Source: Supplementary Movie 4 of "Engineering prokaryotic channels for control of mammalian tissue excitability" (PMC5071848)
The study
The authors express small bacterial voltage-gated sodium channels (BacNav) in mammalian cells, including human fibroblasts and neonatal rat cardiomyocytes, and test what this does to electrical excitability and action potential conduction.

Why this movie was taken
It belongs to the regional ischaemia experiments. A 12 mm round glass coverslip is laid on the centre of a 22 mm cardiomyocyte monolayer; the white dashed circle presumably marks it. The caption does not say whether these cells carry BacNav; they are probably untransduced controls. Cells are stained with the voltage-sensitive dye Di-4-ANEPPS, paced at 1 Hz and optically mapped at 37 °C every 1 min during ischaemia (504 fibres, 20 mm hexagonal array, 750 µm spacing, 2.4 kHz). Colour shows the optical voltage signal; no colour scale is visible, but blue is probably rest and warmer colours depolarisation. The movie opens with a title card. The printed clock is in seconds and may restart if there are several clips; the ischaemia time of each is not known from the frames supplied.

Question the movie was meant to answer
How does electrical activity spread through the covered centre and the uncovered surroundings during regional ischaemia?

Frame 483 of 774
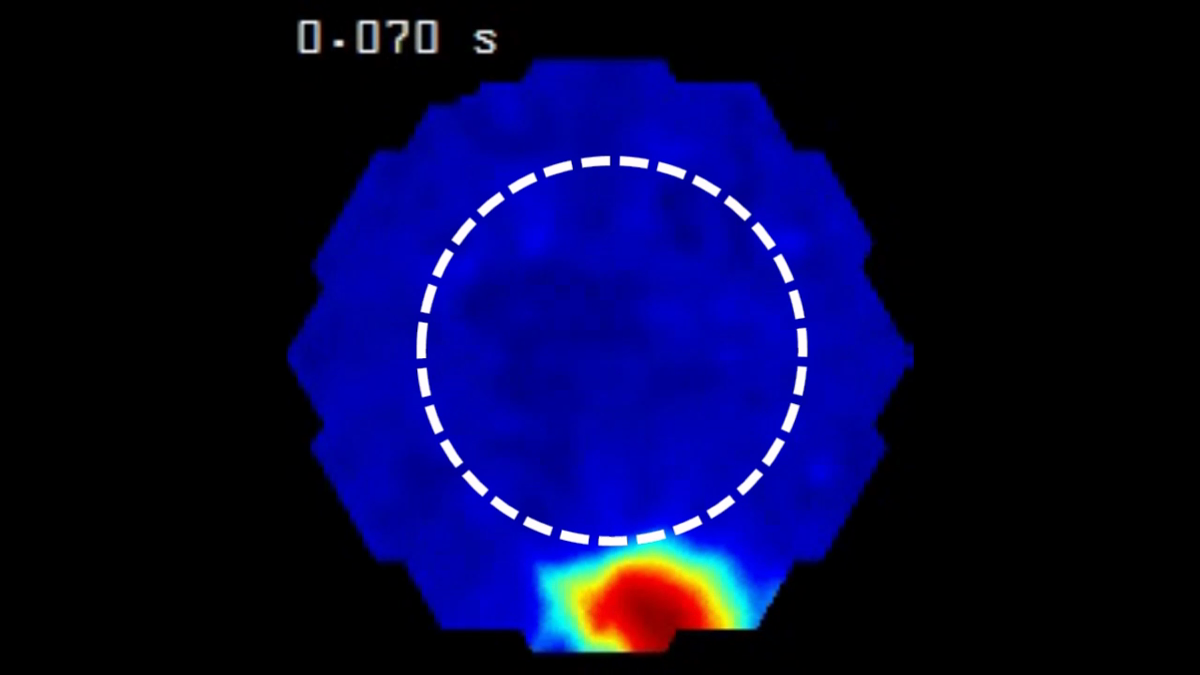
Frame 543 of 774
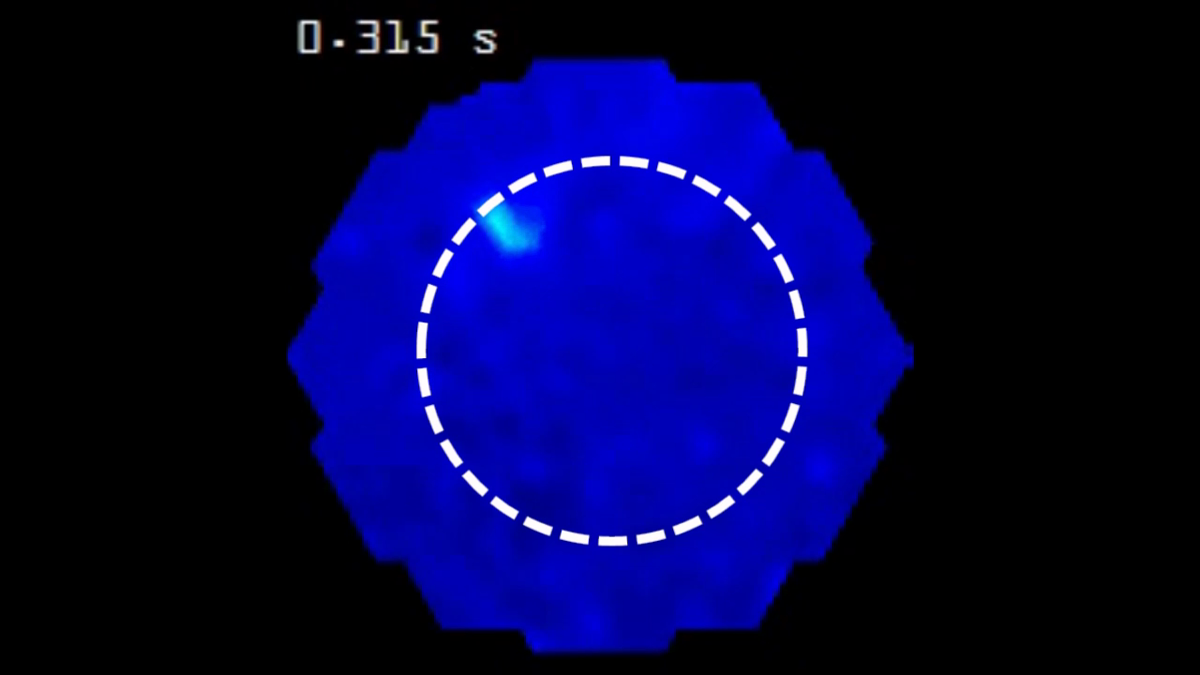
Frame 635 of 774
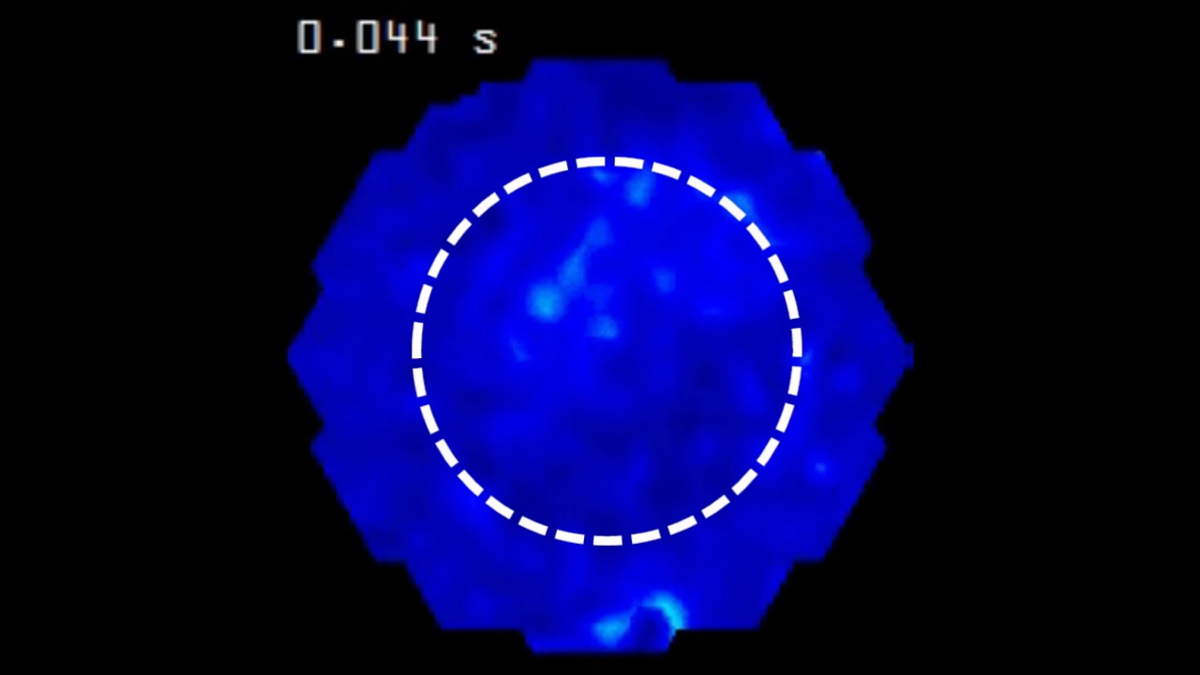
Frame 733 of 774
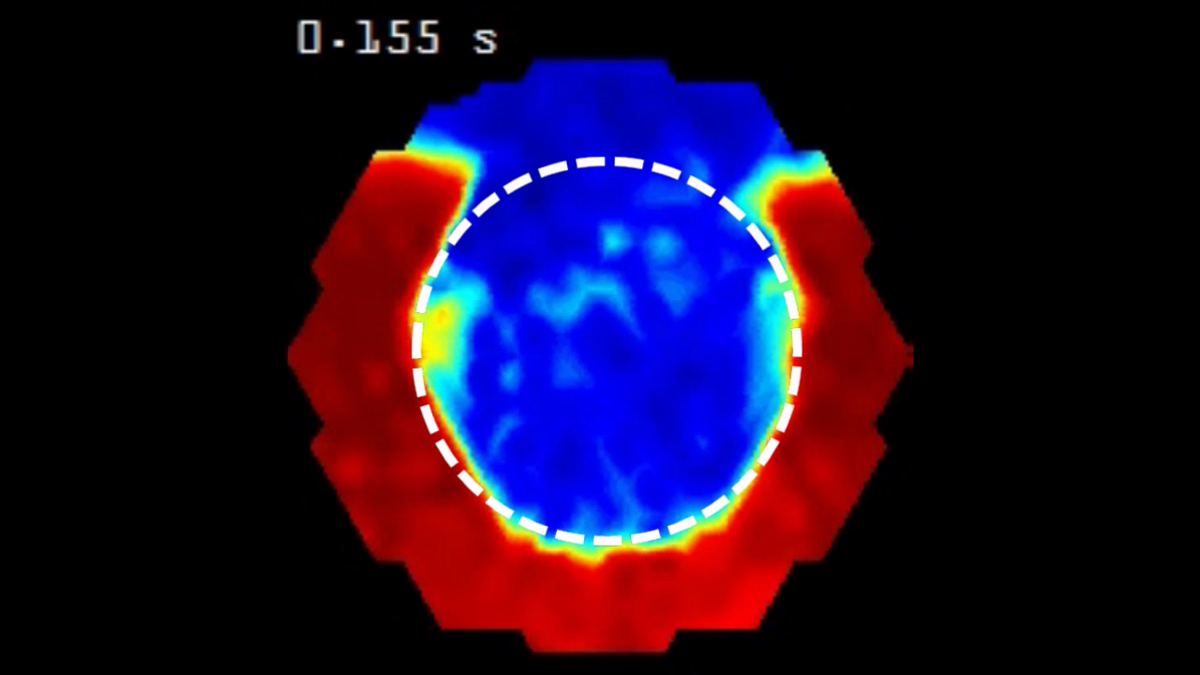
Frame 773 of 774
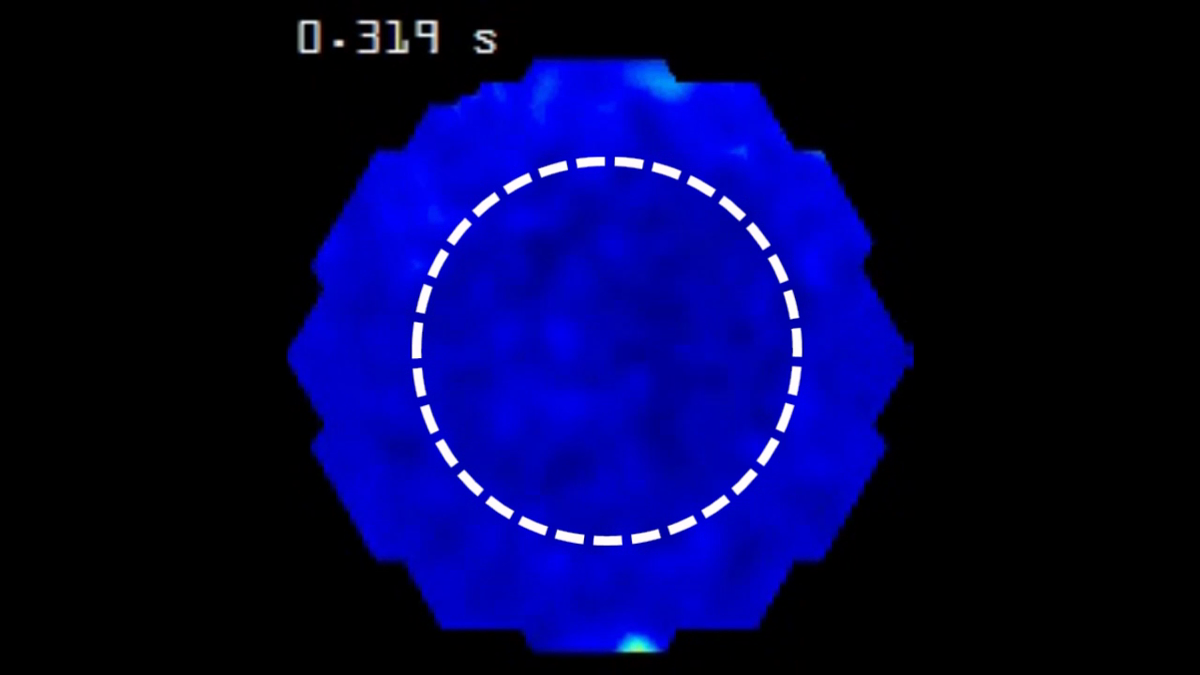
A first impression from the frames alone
Fading, short-lived responses enter the blocked region from its sides. Frames at 0.138–0.155 s show intermediate signal bands just inside both side borders while the rim beside them is fully depolarised. The source-side border, next to equally depolarised rim, shows little. The bands are almost gone by 0.220 s, when the neighbouring rim is still partly depolarised. Passive gap-junction spread should follow the rim's time course at every border. Inference: the side cells fire weak responses that die out as they move inward, so they are partly excitable and still coupled. The wave runs along these borders but meets the source border head-on, so the angle of approach may also matter.

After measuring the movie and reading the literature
Weak, brief responses linger along a blocked region's sides
In one recorded beat, 11 minutes after part of a sheet of rat heart cells was starved under a glass disc, the wave no longer crossed it, but cells just inside its left and right edges still gave small responses about half as long as those of the healthy cells beside them.

What came out against the first reading goes first. The idea that the angle of approach decides where responses enter fails: the rim wave runs roughly along the border at 22 of 24 sectors, but only the flanks carry clear bands (rho 0.16, p 0.45). Dying out on the way in is clear only on the right. On the left, duration does not shrink with depth (rho +0.46). And a passive cable driven by the short signal at the very edge fits the inner bands fairly well (rms 0.019-0.024). There is one beat in one monolayer, played twice.

The bands themselves are real in the pixels. On a 0.75 mm lattice inside the circle, 12 of 15 positions on the left and 8 of 16 on the right rise above 0.2 of full scale, against 0 of 15 facing the pacing site and 0 of 13 at the far side; 5 of 15 lie in the lower-left and upper-left corners and 0 of 16 in the right-hand corners. All 25 are shorter than the rim beside them, with medians of 50 and 37 ms on the flanks against 86 and 91 ms.

The healthy rim cannot produce this passively. Driven by the rim, a cable gives responses of 81-83 ms at every depth and misses the data by several times the noise. Something inside the border must therefore repolarise early. At 6 min, while the disc still conducted, its cells at the sides were already mostly at 53-67 ms against 84-90 ms outside. The simplest reading is a less affected fringe in which some cells still fire small, shortened action potentials. Whether firing continues through the band or stops at the edge and spreads passively is open: passive spread predicts 52 ms deep on the right where 33 ms is seen, and needs a very long space constant on the left.

Display limits matter. Covered cells reach full colour at 6 min although the paper's example trace is about 40% of baseline, so colour is probably rescaled. Core flicker ends with the fade at 221 ms. The functional border departs from the drawn circle; uneven covering may set the sides, but this is untested.

The paper reports shortening, partial block and loss of active sites, then complete block; Fig. 6h is blank across the disc. Coverslip work describes mitochondrial failure spreading from centre to edge, which would leave an edge until last. This is an ordinary border-zone fringe, with an unexplained position.

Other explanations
1. Edge cells fire, inner band is passive spread and interpolation (about 40%): evidence above; it is as good as the first reader's reading or better.
2. Passive copy of the healthy rim, the finding's stated refutation (about 5%): rejected by the rim-driven cable and the falling band/rim ratio (left 0.47 to 0.16, right 0.29 to 0.06). Residual doubt: possible clipping of rim colour.
3. Display or processing artefact (about 10%): the movie has covered cells at full colour at 6 min (median peak 1.0), while the paper's example ischaemic trace is about 40% of baseline, so sites are probably rescaled and colour is not amplitude. Core flicker tracks the rim response. Against: smooth bands on both flanks.
4. Other causes, for example motion, not examined (about 10%).
Why the sides, a separate question. Angle of approach came out against: the rim front runs within about 45 deg of tangential at 22 of 24 sectors, yet only the flanks carry bands; |incidence - 90| against band peak gives rho 0.16, p 0.45. Only two sectors (270, 285 deg) are met head-on. Uneven covering or diffusion at the coverslip edge is more likely but is inference; 6-min durations did not predict it (bottom 64-66 ms, similar to the sides; upper-left longest at about 80 ms yet almost no band).

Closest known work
Nearest opened: PMC9852550 (passages), coverslip ischaemia in neonatal rat monolayers. Same model; mitochondrial depolarisation starts centrally and spreads to the coverslip edge, with an inexcitable area. Differs: the passages read show no short responses at the edge. PMC4821233 (passages), human ventricle model with APD shortening, a border zone and electrotonic current; simulation about EADs and reentry. PMC5071848 (opened) is the source. PMC3618345, PMC8923475, PMC4533242 were seen only as search abstracts. Shortened, graded border-zone responses in acute ischaemia are established knowledge. Left as new: only the uneven position of the fringe in one monolayer at nominal complete block; no paper showing it was found in 10 searches.

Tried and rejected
Two 11-min passes as two beats (replay). Low-pass copy and cable driven by the rim. Approach angle over 24 sectors (no relation). Tissue anisotropy: fitted speeds at 0 min 23.4 and 21.8 cm/s, 7% apart (whose printed values need multiplying by 10). Pre-stimulus noise as gauge of site gain (too variable). Simple displacement of the circle. Falling duration with depth as a general sign of decrement: right only, reversed on the left.

